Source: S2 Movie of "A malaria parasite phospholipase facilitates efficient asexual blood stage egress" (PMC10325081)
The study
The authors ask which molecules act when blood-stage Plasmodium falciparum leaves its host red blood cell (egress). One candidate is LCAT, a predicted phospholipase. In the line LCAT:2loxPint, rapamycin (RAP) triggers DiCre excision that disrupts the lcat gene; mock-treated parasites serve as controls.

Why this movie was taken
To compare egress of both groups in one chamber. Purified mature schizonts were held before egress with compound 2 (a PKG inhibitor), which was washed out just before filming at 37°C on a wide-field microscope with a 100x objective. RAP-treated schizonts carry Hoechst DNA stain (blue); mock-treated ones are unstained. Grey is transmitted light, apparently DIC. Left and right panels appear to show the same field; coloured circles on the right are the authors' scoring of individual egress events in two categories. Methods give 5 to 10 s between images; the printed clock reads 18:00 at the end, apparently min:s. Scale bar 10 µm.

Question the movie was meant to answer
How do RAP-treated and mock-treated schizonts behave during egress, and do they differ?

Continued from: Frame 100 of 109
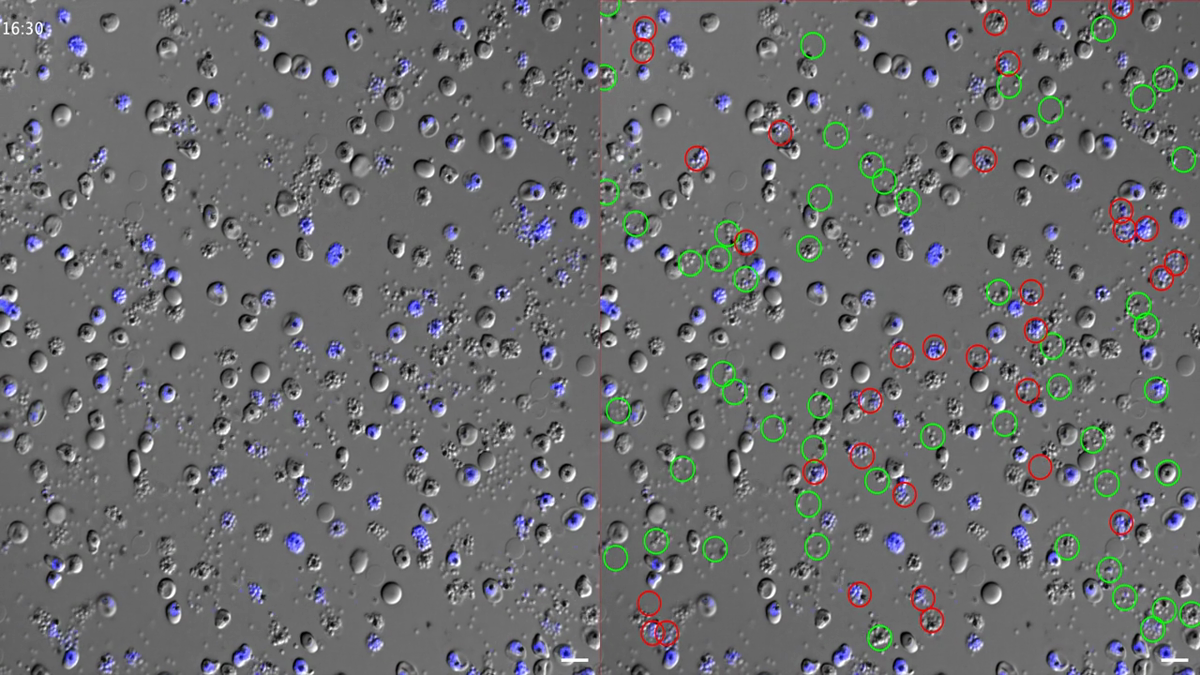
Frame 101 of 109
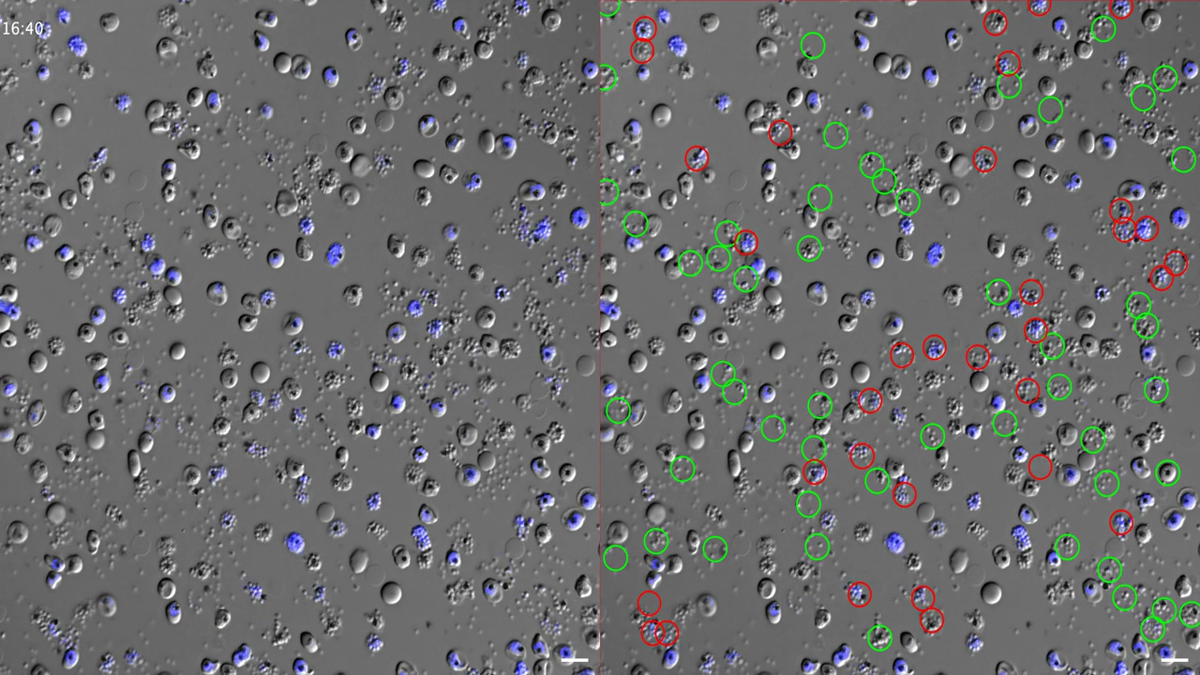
The clearest step is the dispersal of a RAP-treated schizont scored with most controls. It had opened by 16:30 but was still a bunched, Hoechst-stained group; by 16:40 its merozoites have separated into a loose scatter with little dense core left. It kept its host-cell rim until 16:20, so opening and dispersal took only about 20 s, as fast as in the quick controls. In this cell, whatever held the merozoites together gave way quickly without LCAT. An unmarked stained cluster also seems to loosen, though it stays in place.

Other mutants keep the contrast. The elongated clump that opened at about 16:00 may have slackened slightly, but its merozoites remain together, and the dense arc and several stained rosettes hold their arrangement. Hoechst becomes weaker and patchier on several clusters whose merozoites barely move, which is probably a refreshed image and not DNA loss. The last compact marked control is unchanged, so no new rupture is clear.

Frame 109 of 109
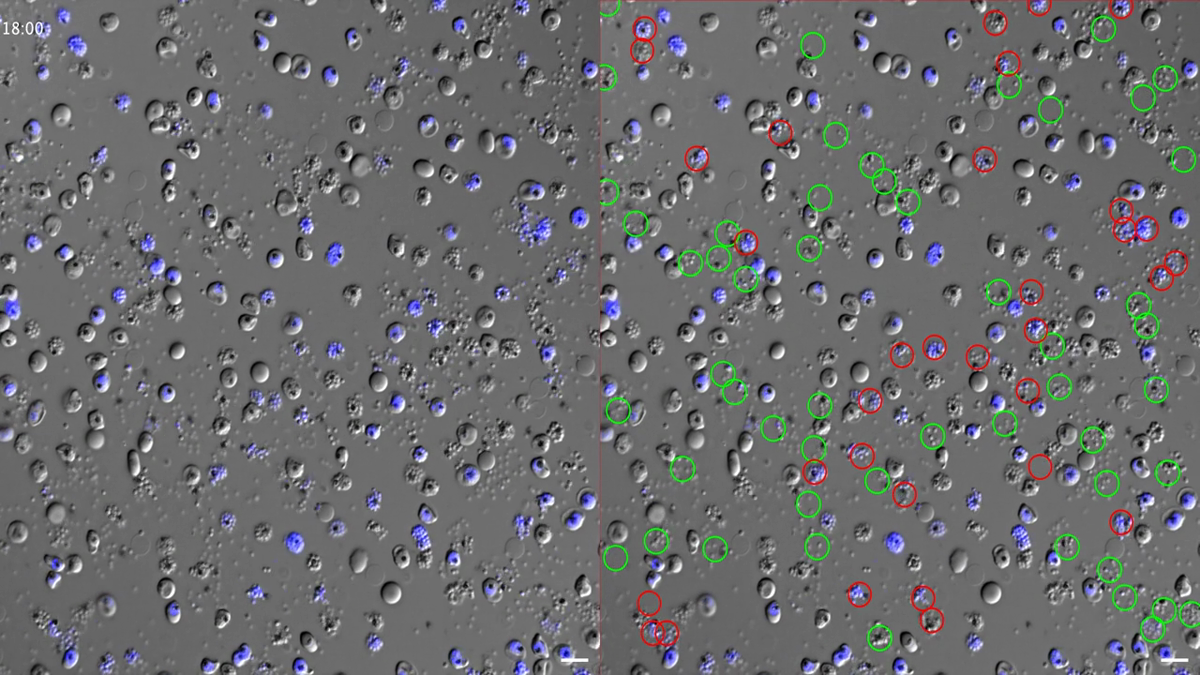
The last marked control now completes egress, late but in the usual control manner. It stays compact, with dark haemozoin, through 17:30, shows separate merozoites at 17:40, and by 18:00 has let them spread into a loose group, so a slow start did not impair release. Two other controls, whose merozoites had been visible but grouped for about three minutes, disperse at around 17:00. In controls too, then, visible merozoites can wait for minutes, probably for the host membrane to open.

The mutants end the movie divided. The dense arc and several Hoechst-stained rosettes remain packed, the arc about twelve minutes after rupture, while the RAP-treated schizont that scattered by 16:40 stays dispersed. Losing LCAT therefore leaves rupture possible but often delays or blocks merozoite separation. A lipase clearing PVM or other membrane remnants would explain this, but the movie does not report LCAT activity or identify what holds the clusters.

Many unmarked compact schizonts, stained and unstained, never opened, and unmarked rosettes of both groups never scattered. Some may be immature or stalled; the marked events alone cannot exclude that LCAT also affects how often egress begins.

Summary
Merozoites leave an infected red cell through two barriers: the parasitophorous vacuole membrane (PVM), then the host membrane. In established work, PKG activity, which compound 2 blocks, drives SUB1 release and both ruptures, and PVM rupture appears in transmitted light as merozoites suddenly becoming visible (PMC8167364). After washout, schizonts started individually: the first marked cell showed merozoites by 00:20, a clearly stained RAP-treated one opened at about 02:00, and the last marked control opened at 17:40. Waves followed at about 05:20–06:40, 08:00–10:20 and, in controls, 12:00–12:30. Fast controls went from compact to scattered within tens of seconds; others first held visible merozoites for up to nearly four minutes. RAP-treated schizonts also opened, but many left clusters. One dense arc, formed by about 05:50, was still packed at 18:00. Other mutants dispersed well, one by 12:40 and another by 16:40. Losing LCAT thus seems to make merozoite separation less reliable without abolishing rupture. What holds the clusters was not shown.

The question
The movie answers partly. Of 84 marked cells, 43 show Hoechst at the start (two only weakly) and 41 do not. The mostly mutant mark sits on 28 stained and 5 unstained cells, the other on 15 stained and 36 unstained. Three minutes after merozoites appeared, cells with the mostly mutant mark usually kept them denser within the old outline (in about 86% of pairings with the other mark), so the marks probably mean clumped versus scattered release (frames 33, 41, 63, 91, 109). The overlap is real: several mutants disperse (frames 49, 77, 101), one bursting at 15:20 was not marked at all, and some controls keep loose groups. Unmarked rosettes occur in both groups. This is one field, and the marks are a selection. Only mutants carry Hoechst, so a dye effect is not excluded; a dye swap would test it. The cause of clumping and any effect on egress frequency stay open.

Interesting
1. A mutant rosette may be two different things: merozoites freed from the PVM inside an unopened host membrane, or merozoites held after it opens. One RAP-treated cell was a rosette at 05:20 and widened only at 08:10; others spilled past their outline and still clumped. In the companion S3 movie, stained rosettes sit within phalloidin rings for minutes, though conditions may differ. Loss of SERA5 leaves clusters caught in partly ruptured membrane (PMC5500368). I am fairly sure both forms exist, unsure which LCAT affects. PVM and host-membrane markers in the same cells would decide.

2. Some controls hold visible merozoites for one to nearly four minutes before scattering. The delay between PVM breakdown and host-membrane rupture may therefore vary widely. I am confident of the wait, less sure which membrane is intact. Labelling both membranes would time each step, and SERA6 inhibition should prolong the wait if cytoskeletal cleavage sets it.

3. Neighbouring mutants either scatter within seconds or stay clumped for minutes. Incomplete excision, leftover LCAT or redundant lipases could explain this. I am sure of the variation, not the cause. Single-cell excision reporters would test it.

